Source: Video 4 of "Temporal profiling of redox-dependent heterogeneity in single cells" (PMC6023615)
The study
The authors use the redox sensor Grx1-roGFP2 with flow cytometry, cell sorting and microscopy to follow oxidation in individual budding yeast (Saccharomyces cerevisiae) cells as cultures age, and test how deleting selected genes affects the cells.

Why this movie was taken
It is one of four matching recordings (wild type, and pnc1, hsp30 and dhh1 knockouts) made to compare the strains. This one is labelled as the dhh1 knockout, which lacks the RNA helicase Dhh1; the caption text also says "wild type cells", apparently copied from Video 1. Cells were on Concanavalin A-coated slides in synthetic medium at 30°C, on a time-lapse confocal microscope, one image every 5 min for 6 h. Single grey panel that looks like transmitted light; no fluorescence colour is visible, and the channel is not stated. The file holds 313 frames but only about 74 distinct images, so many frames are repeats. No clock or scale bar is visible.

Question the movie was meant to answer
How do cells of this strain grow, divide and look over six hours?

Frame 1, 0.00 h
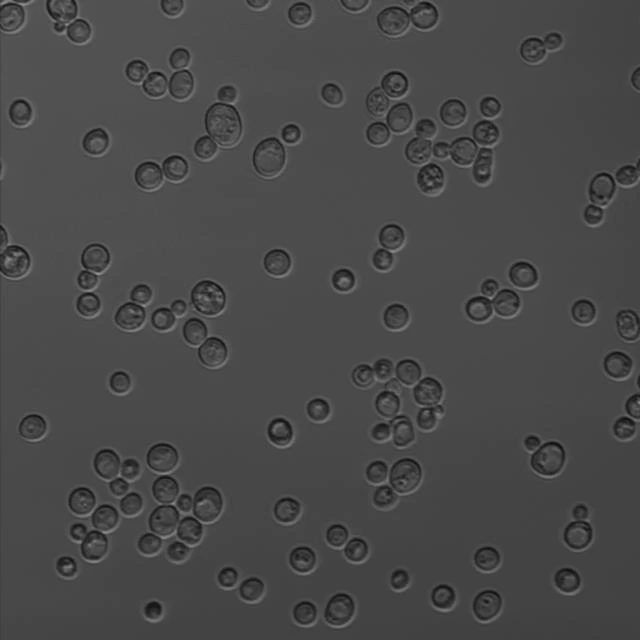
These are budding yeast cells, each enclosed by a stiff wall and multiplying by polarised growth: a mother in late G1 commits to division, directs secretion to one spot, fills a bud, sends a nucleus into it and separates by cytokinesis. The strain is labelled as lacking Dhh1, a DEAD-box helicase that in other work represses translation, promotes mRNA decapping and helps form P-bodies. Its loss could therefore disturb how cells retune gene expression when nutrients or redox state change, although the partly copied caption leaves some doubt about strain identity. The movie tests how such cells grow and divide over six hours; oxidation itself cannot be read from this transmitted-light-like view.

At the start the population is sparse and mixed. Many cells are round and apparently unbudded, which fits G1 or recent slow growth, while others carry a small attached cell that is either a bud or a daughter not yet separated; one image cannot tell which. Cell size varies widely, and a few very large ovoid cells stand out, perhaps old mothers or cells delayed in the cycle. Smooth round areas inside many cells are probably vacuoles, and several cells look granular, possibly from stored material or stress. The cells have ample free surface, so crowding should not limit early growth.

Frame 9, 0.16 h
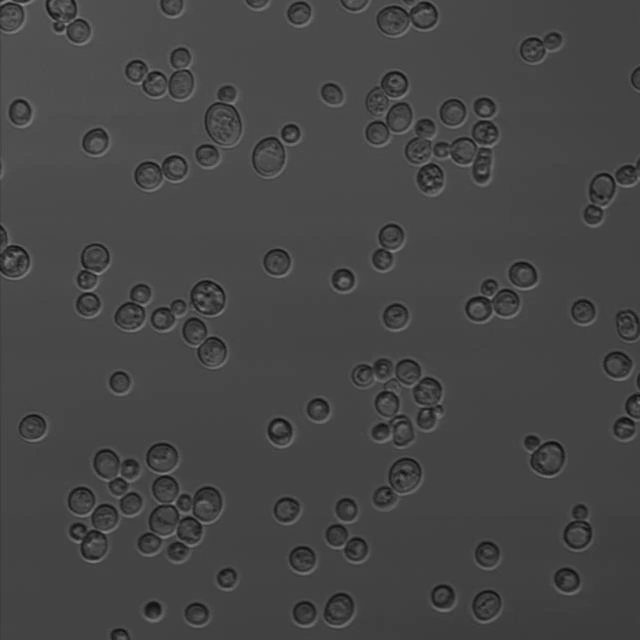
Over these first ten minutes the cells do not visibly advance through the cycle: I can find no clear new bud and no convincing enlargement of the small attached cells. That is too short to call an arrest, since in other work a budding yeast bud takes an hour or more to fill.

What changes is which cells are held in place. Yeast cannot crawl, so a cell stays put only if Concanavalin A grips the mannoproteins of its wall or a septum still ties it to its mother. One round cell beside a very large ovoid cell comes free within five minutes and then settles against a separate pair, while a few other lone cells shift or disappear from view. These cells were probably loosely bound and carried by fluid motion. Their easy release shows that some touching neighbours in the first frame were not buds but separate cells. The small cells that stay with their partners remain candidate buds, though firm adhesion would look the same.

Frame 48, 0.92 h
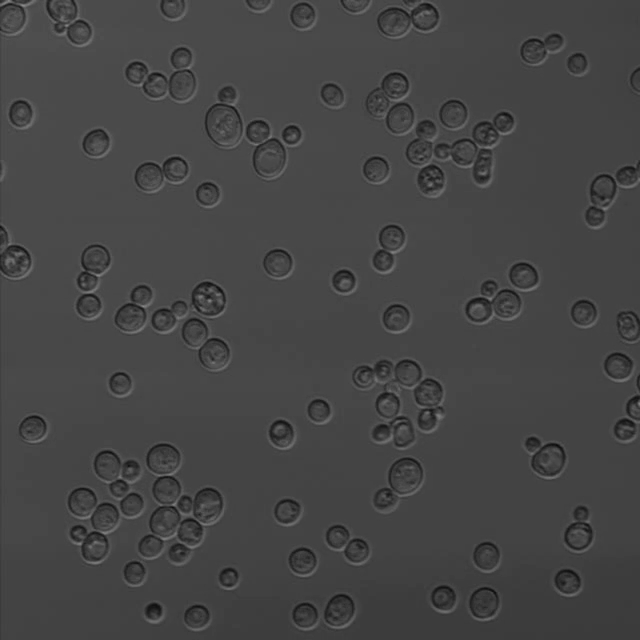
Many unbudded cells are now growing in G1, even though none has clearly budded yet. Roughly half of the in-focus round cells followed have swollen evenly, gaining about 10–20% in outline area since the start, as a cell does when it adds wall and cytoplasm before Start. This argues against a simple lag without growth. Granular cells, the large ovoid cells and the small attached cells stay within a few per cent of their first size, so the swelling is not a focus or scale effect. In other work, a growing bud enlarges noticeably in 45 minutes, so many of these small attached cells are probably finished daughters, stuck neighbours or stalled buds.

Some cells remain weakly held. One round cell passes from neighbour to neighbour, briefly resting against a single cell and then a cluster before moving beyond it. Another settles between two large ovoid cells, so the new contact there is an arrival, not a birth. Internal granules and vacuole outlines shift in several large cells, which probably reflects moving vacuolar contents.

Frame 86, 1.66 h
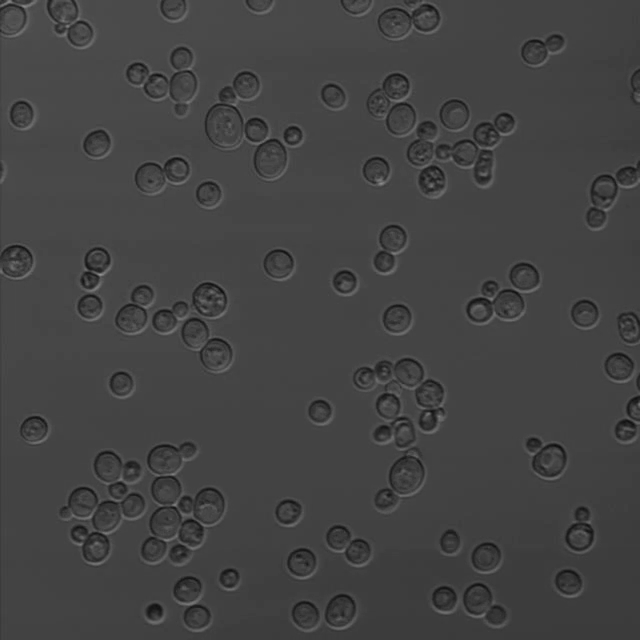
Some cells have now passed Start and begun budding, after swelling through the first hour: several reach about 20–30% more outline area than at the start, so the quiet first hour was at least partly growth toward a budding size. A cell near the bottom edge carries a tiny bud by 1.07 h, and by 1.66 h its bud is more than half the mother's width. A large cell in the lower cluster forms a small point on its wall by 1.25 h, and within about 20 minutes this becomes a round bud on a narrow neck; its neighbour buds slightly later, on its free outer side. A cell in the upper-left cluster buds from about 1.32 h. Because these buds swell in place from almost nothing, they are growth, not arrivals.

In other work, passing Start activates Cdc42, which directs actin and secretion to one wall patch. Most of the small attached cells present from the outset have still not enlarged, so many are probably finished daughters still below the size for Start, or not growing at all. The strain can therefore initiate buds, though not in synchrony. The full-sized cell now beside the large ovoid cell drifted in.

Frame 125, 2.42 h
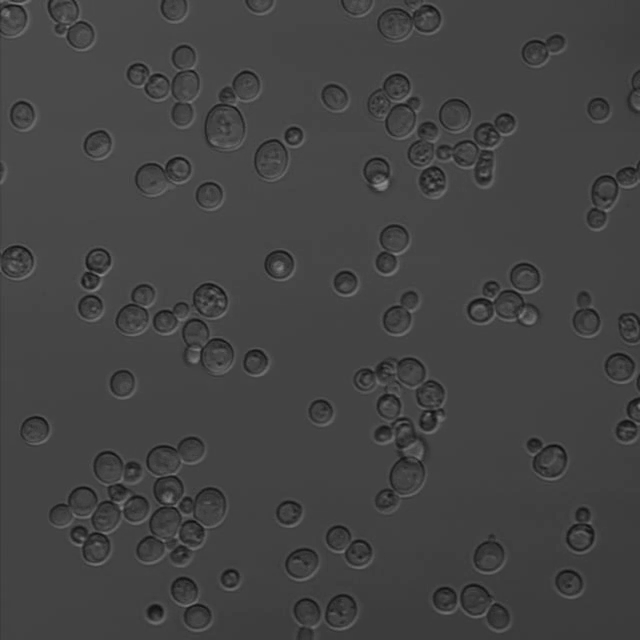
Budding is now spreading through part of the population, as more cells pass Start and direct wall growth to one site. One isolated cell shows a small point at 1.91 h, and by 2.42 h its bud is roughly two-thirds the mother's width. That half-hour of steady swelling suggests that secretion and wall synthesis work well once a cell commits. Others start at different times, including one with only a tiny bud at 2.42 h. The bright growing caps on several cells are probably buds outside the focal plane, so some budding may be hidden.

Earlier buds in the left-hand clusters now approach daughter size, but separation is not resolved. One budded mother near the bottom shows a new point beside its large bud, possibly the start of a second cycle. Many small attached cells and several granular cells remain static, so the population is split between dividing and non-dividing cells. The wandering round cell, probably the same one, has moved on again.

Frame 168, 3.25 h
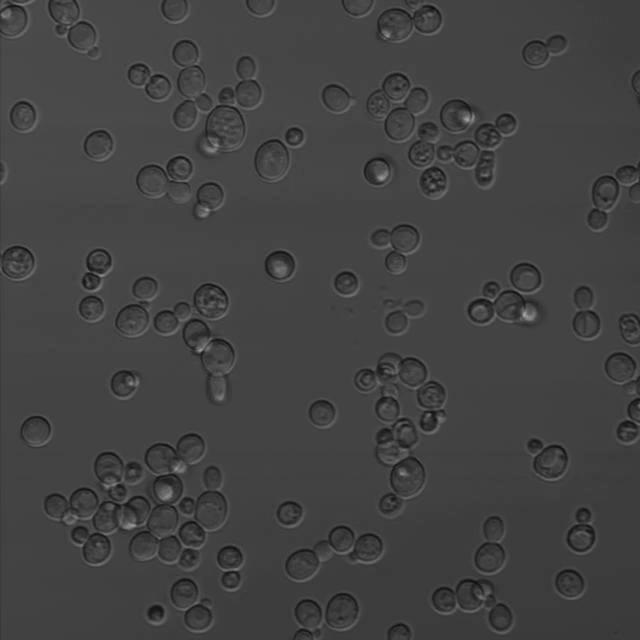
Budding has become widespread as more cells pass Start, and the first budded cell bursts. The isolated cell that made its bud from 1.91 h is intact at 3.00 h, with a bud nearly four-fifths its own width. By 3.08 h both mother and bud have shrunk and paled, with specks of spilled material beside their junction. The mother loses about a third of her outline area between two images, which fits sudden loss of turgor. This comes about 70 minutes after the bud appeared, late in bud growth, when in other work yeast is completing cytokinesis.

Some of the largest cells also bud, so large size alone did not mean permanent arrest. A big mother in the left-central group shows a point at 2.69 h and by 3.25 h bears a clearly elongated bud; another in the lower-left cluster follows a similar course. This shape fits apical growth, in which secretion stays focused at the tip. A very large ovoid cell also probably gains a bud, partly outside focus. The bud that was a tiny point at 2.42 h is now about two-thirds its mother's width, and the new point beside a large bud near the bottom has enlarged, strengthening the case for a second cycle.

The wanderer has settled against a small lone cell by 2.69 h, so that new pair is not a division. Several granular cells and small attached cells remain static.

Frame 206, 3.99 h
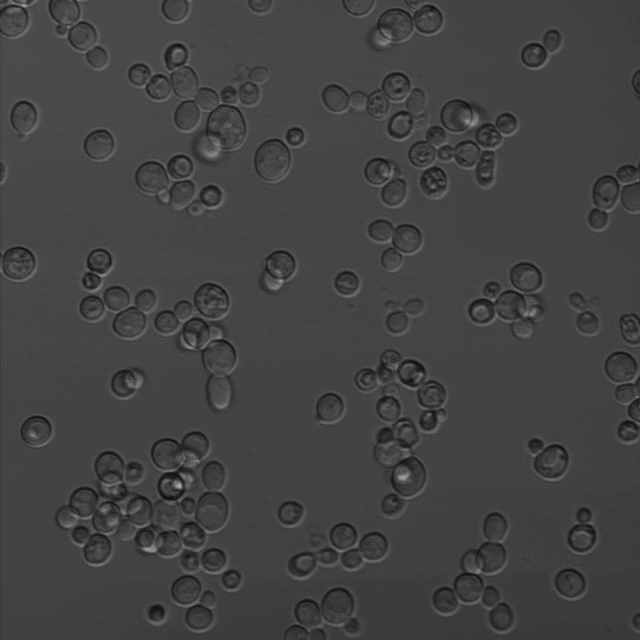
Growth continues, but budded cells now burst repeatedly. A mother with a large bud near the right edge shrinks and pales by 3.33 h; a mother and bud touching the upper-left cluster follow by 3.74 h, a mother and bud in the lower-central chain by 3.92 h, and another pair in the upper-central cluster by 3.99 h. Each bud grew in place from a point seen earlier, so these are mother-bud pairs, and each burst comes about 70–105 minutes after the bud appeared. The mothers lose about a third of their outline area, and the spilled material lies near the junction of the two bodies. Turgor stretches the yeast wall, so rupture deflates it; both halves failing together suggests a still-open neck, or two walls giving way at the septum. In other work, dhh1 mutants die by lysis at 37°C and sorbitol improves their growth (PMC5040787), but these cells are at 30°C and imaging stress or aged walls remain alternatives.

Elsewhere, the elongated bud on the big left-central mother widens, consistent with a switch from apical to more even growth. A tiny bud in the upper-central group reaches over half its mother's width, while two lone cells show new points. The daughter growing as an out-of-focus cap beneath a lone upper-central cell rolls out beside it by about 3.41 h and comes into focus.

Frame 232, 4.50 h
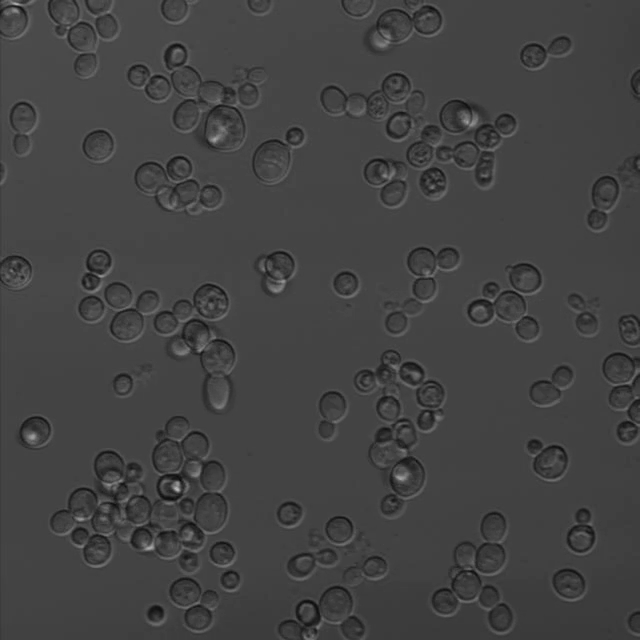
Bud growth and lysis continue side by side. The two lone cells that had just made points fill buds to about two-thirds of their mothers' width within half an hour, so committed cells still deliver wall and membrane quickly. The big mother near the centre starts another bud by 4.17 h while its first, out-of-focus daughter stays attached. This supports re-entry into the cycle before separation, as budding yeast mothers often do.

Meanwhile, a lone budded cell collapses by 4.32 h and a second mother-bud pair in the lower-central chain by 4.50 h, leaving paler, smaller bodies and debris. Their buds had appeared about 95 and 80 minutes earlier, so again the loss comes late in bud growth rather than at bud emergence. A pair at the right edge gives way to granular remains by 4.32 h and probably burst too. Lysis therefore strikes cells that are cycling, and the shared timing points to the mother-bud junction around cytokinesis or separation; imaging damage remains an alternative.

The new isolated pair at the right drifted from a nearby cluster. The bright patch in the very large ovoid cell is probably its attached bud now lying beneath it.

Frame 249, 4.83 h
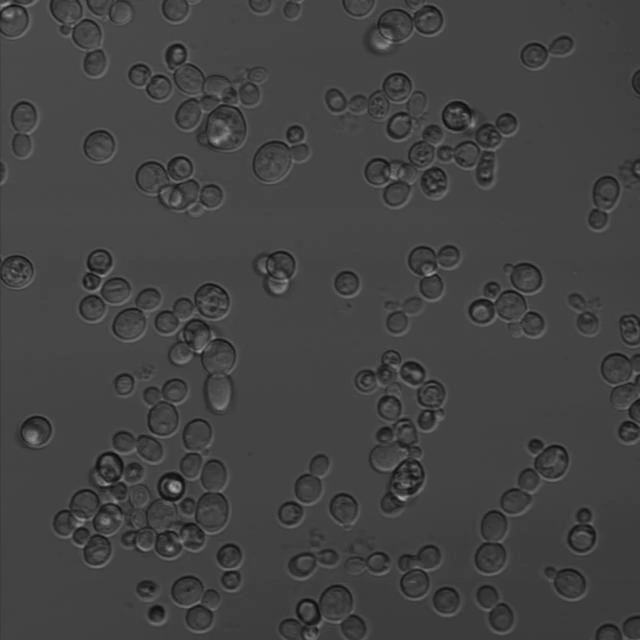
Growth, separation and cell loss now proceed together. The lone unbudded cell near the right edge makes a point by 4.68 h and carries a tiny bud by 4.83 h. A lone lower-central cell turns in place as its wall becomes pointed, then buds; a mother in the right-central group also starts one. One of the very large ovoid cells in the upper-central region, unbudded until now, makes a point at about 4.58 h beside the small cell it has touched from the start, so that old neighbour was not its current bud. New cycles are therefore still beginning, even in the largest cells.

The lower-left and lower-right clusters loosen, and one lower-right mother moves off with its daughter and bud. Such units probably share necks or septa, whereas the contacts that opened were only adhesion. Two budded pairs drift against other cells, so the longer chain at the right is not a lineage.

A mother and bud in the upper-central group shrink and pale by 4.75 h, with debris nearby, about 95 minutes after the bud appeared, repeating the bursting pattern. Three other large cells instead turn dark, granular and slightly smaller within one image interval, one by 4.66 h and two by 4.83 h. Each had a bright cap, probably a bud lying beneath it. This may be vacuole or membrane failure with the contents retained, but the cause is not visible.

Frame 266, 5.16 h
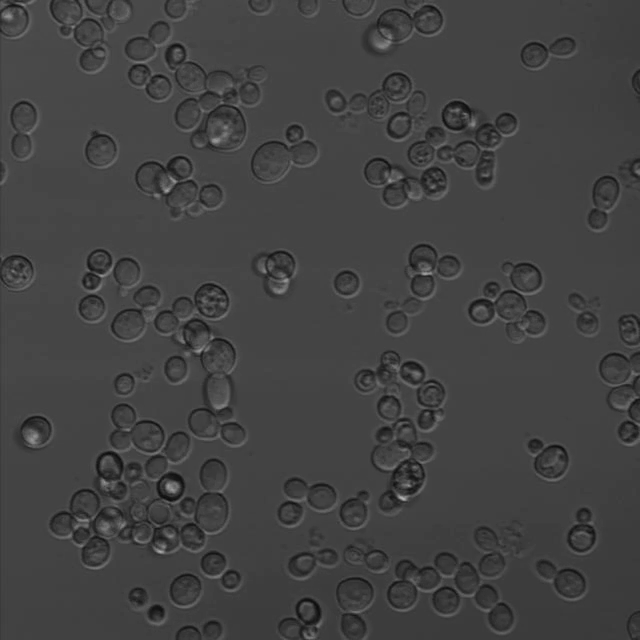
The strain keeps starting cycles and losing cells at the same time. The lone upper-left cell, unbudded until now, makes a small point by 5.16 h. The bud of one very large ovoid cell swells to nearly half its mother's width, the newer bud on the other reaches about two-thirds, and the tiny bud on the lower-right mother lengthens, as expected while secretion is aimed at the tip. Even very large cells therefore still support fast wall growth.

A large cell in the lower-left cluster abruptly becomes a smaller, clearer body by 4.95 h, which fits turgor loss through a broken wall or membrane. In the lower-right cluster, the mother that carried a tiny bud at 2.42 h is full-sized with her grown daughter at 5.10 h; by 5.16 h both are shrunken, and a granular cloud, probably spilled cytoplasm, sits beside their junction. These two are a true mother and daughter, still touching nearly three hours after budding, much longer than in the earlier bursts. Their joint collapse fits a fault at the shared neck or septum.

The rotating mother by the pale elongated body keeps its daughter and bud, while a pair drifts into the upper-left region. The dark, granular cells neither bud nor recover.

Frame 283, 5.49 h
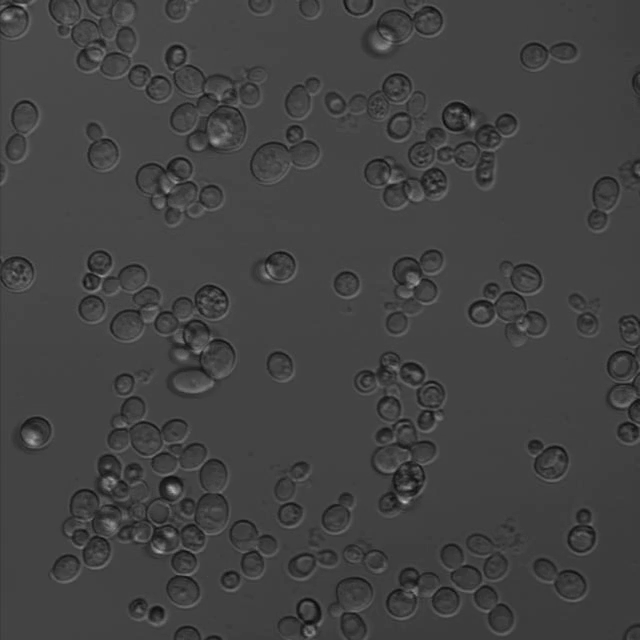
A completed cell division probably becomes visible. The bright, out-of-focus daughter under the big central mother disappears by 5.34 h, just as a full-sized lone cell appears nearby and then drifts off, while the second bud stays on the mother. In other work, daughters secrete chitinase and glucanases that dissolve the septum, though a passing cell could also explain this arrival.

New buds still grow fast: the upper-left lone cell's point reaches about half its mother's width in 20 minutes, whereas the larger bud on the lower-right mother now enlarges only slowly.

Lysis continues too. The lower-central pair is full-sized at 5.34 h but pale and shrunken by 5.44 h, with specks beside its junction. This is the lone cell that made its point at about 3.99 h, so mother and bud are lost together about 85 minutes after budding, the same stage as most earlier bursts. They were touching a passing mother-daughter-bud trio shortly before, but that trio stays intact, so contact is probably coincidental. A dark-rimmed cell in the lower-left cluster also shrinks and probably collapses.

The pale elongated body pivots about its contact with the large cell, consistent with attachment at one pole, either a neck or adhesion.

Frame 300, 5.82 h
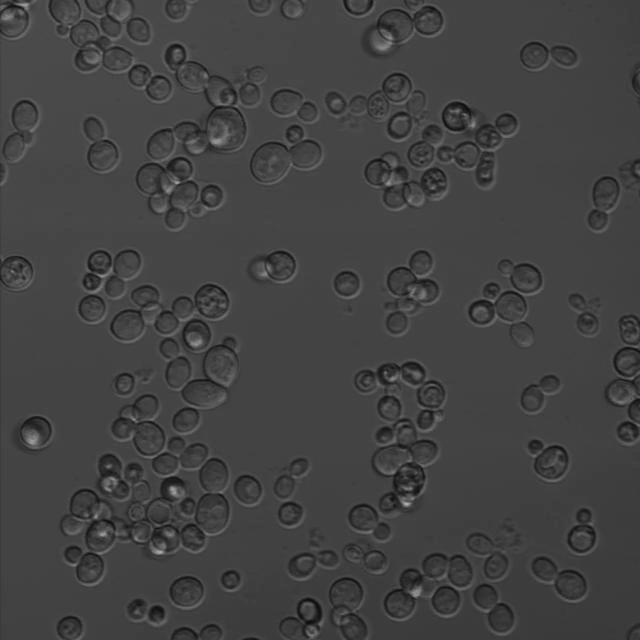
Established buds keep growing, and I see no clear new burst in this interval, so lysis appears intermittent while growth continues. The upper-left lone cell's bud lengthens to about two-thirds of its mother's width, while the lower cell of the left-edge pair has a small bud by 5.82 h.

The large cell joined to the pale elongated body shows a small bud at its opposite end by 5.77 h. It looks bigger within minutes while its mother shifts, so rotation probably exposed a bud already growing. The pale body comes into focus with an intact outline: its pallor was an out-of-focus effect, not evidence of damage. It stays joined at its tapered end, which favours a mother-daughter link and re-entry before separation, without proving it. The pair emerging beside it also rose into focus too quickly to be newborn.

Weak contacts keep failing: a three-cell group disperses, and a mother-bud pair probably leaves the right-central cluster by 5.77 h still joined.

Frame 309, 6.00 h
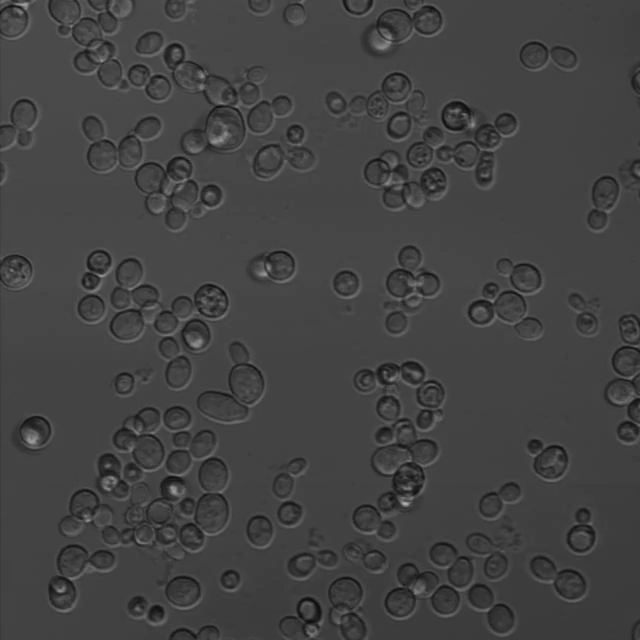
Lysis resumes at the end of the recording, while mother-bud pairs elsewhere stay intact. The very large mother in the upper-central region and the bud she began at about 4.58 h are full-sized at 5.92 h, but by 6.00 h both have shrunk and the bud has paled. As in most earlier bursts, this happens about 85 minutes after the bud appeared and takes both cells at once, which suggests turgor loss through an open neck or a failing septum, although two separate ruptures remain possible. In the lower-left cluster, a large cell deflates in the same few minutes, with a faint plume beside it that is probably escaping cytoplasm.

The large cell joined to the elongated body turns further, revealing a well-developed elongated bud. Its apparent jump in size is too fast for growth alone, supporting the view that rotation exposed it. Several pairs travel still joined, including one leaving the lower-left cluster with a narrow junction drawn into view, so their links outlast weaker contacts.

After six hours, this strain can bud repeatedly, but asynchronously and with recurrent lysis late in bud growth. In the matched wild-type recording, colonies fill much more new space and such collapses are rare, so both features fit the dhh1 label, though one field per strain, with different starting cells, cannot prove the cause.

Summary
Budding yeast multiply by passing Start, directing secretion to one wall site and filling a bud. Turgor stretches the wall, so growth depends on the wall staying strong. In the first hour many unbudded cells swelled by about 10–20% in outline area, G1 growth that preceded budding. New buds appeared from about 1.07 h and spread asynchronously through 3.25 h. Once committed, several cells filled buds to about two-thirds of the mother's width within half an hour, and some mothers began another bud with the first still attached. Probable lysis started at 3.0–3.1 h and recurred to 6.00 h: mothers and their buds suddenly shrank and paled together, often with debris at their junction. Eleven such pairs could be followed from bud emergence; ten burst about 70–110 minutes after it. One daughter probably separated near 5.34 h. A third fraction, including granular cells and many small attached cells, stayed almost unchanged throughout. Weakly held cells drifted and regrouped, so many clusters are not lineages. The area covered by cells rose about 1.6-fold, partly by drift.

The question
The movie answers this in part. Cells labelled dhh1 knockout first enlarge, then bud at different times, and some bud repeatedly. They look round to ovoid, vary widely in size, sometimes make elongated buds, and divide, stay static or burst. The 0.00 and 1.66 h frames show the slow start and first buds; 3.99 h shows widespread budding and pale, collapsed pairs; 5.16 and 6.00 h show continued budding beside debris and static cells. The matched wild type already carries buds at the start, forms compact colonies and covers about three times its starting area by 6.00 h, with only rare collapses; the pnc1 and hsp30 fields nearly fill. So this strain clearly grows least and loses most cells, although an occasional burst also occurs in hsp30. One field per strain, different starting densities and the uncertain caption mean the link to Dhh1 is likely, not proven. Redox state is not visible.

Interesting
1. Mother and bud burst together, late in bud growth, with debris at their junction (3.08, 3.33, 3.74, 3.92, 5.42 and 6.00 h). This timing points to cytokinesis or separation. In other work, dhh1 mutants lyse at 37°C and sorbitol improves growth (PMC5040787), and cells without Chs1 lyse in acid medium unless the separation chitinase is removed (PMC554099). A weak septum, or an open neck passing one rupture to both cells, would fit. I am sure of the pattern, less of the cause. Test with propidium iodide and septum markers, sorbitol, buffered medium, CTS1 deletion and restored DHH1.

2. Granular cells in the upper-right group barely change from 0.00 to 6.00 h while others divide. They could be dead, quiescent or too damaged to pass Start. The split is clear; its meaning is not. Test by adding a viability dye, Whi5 localisation and Grx1-roGFP2, then following each cell's fate.

3. A large left-central mother makes an elongated bud that stays long, then apparently an elongated second bud (3.99–6.00 h). This could reflect prolonged apical growth and slow septum breakdown. I am moderately sure of the shape, less of lineage. Test with septin, Clb2 and chitin markers against wild type.

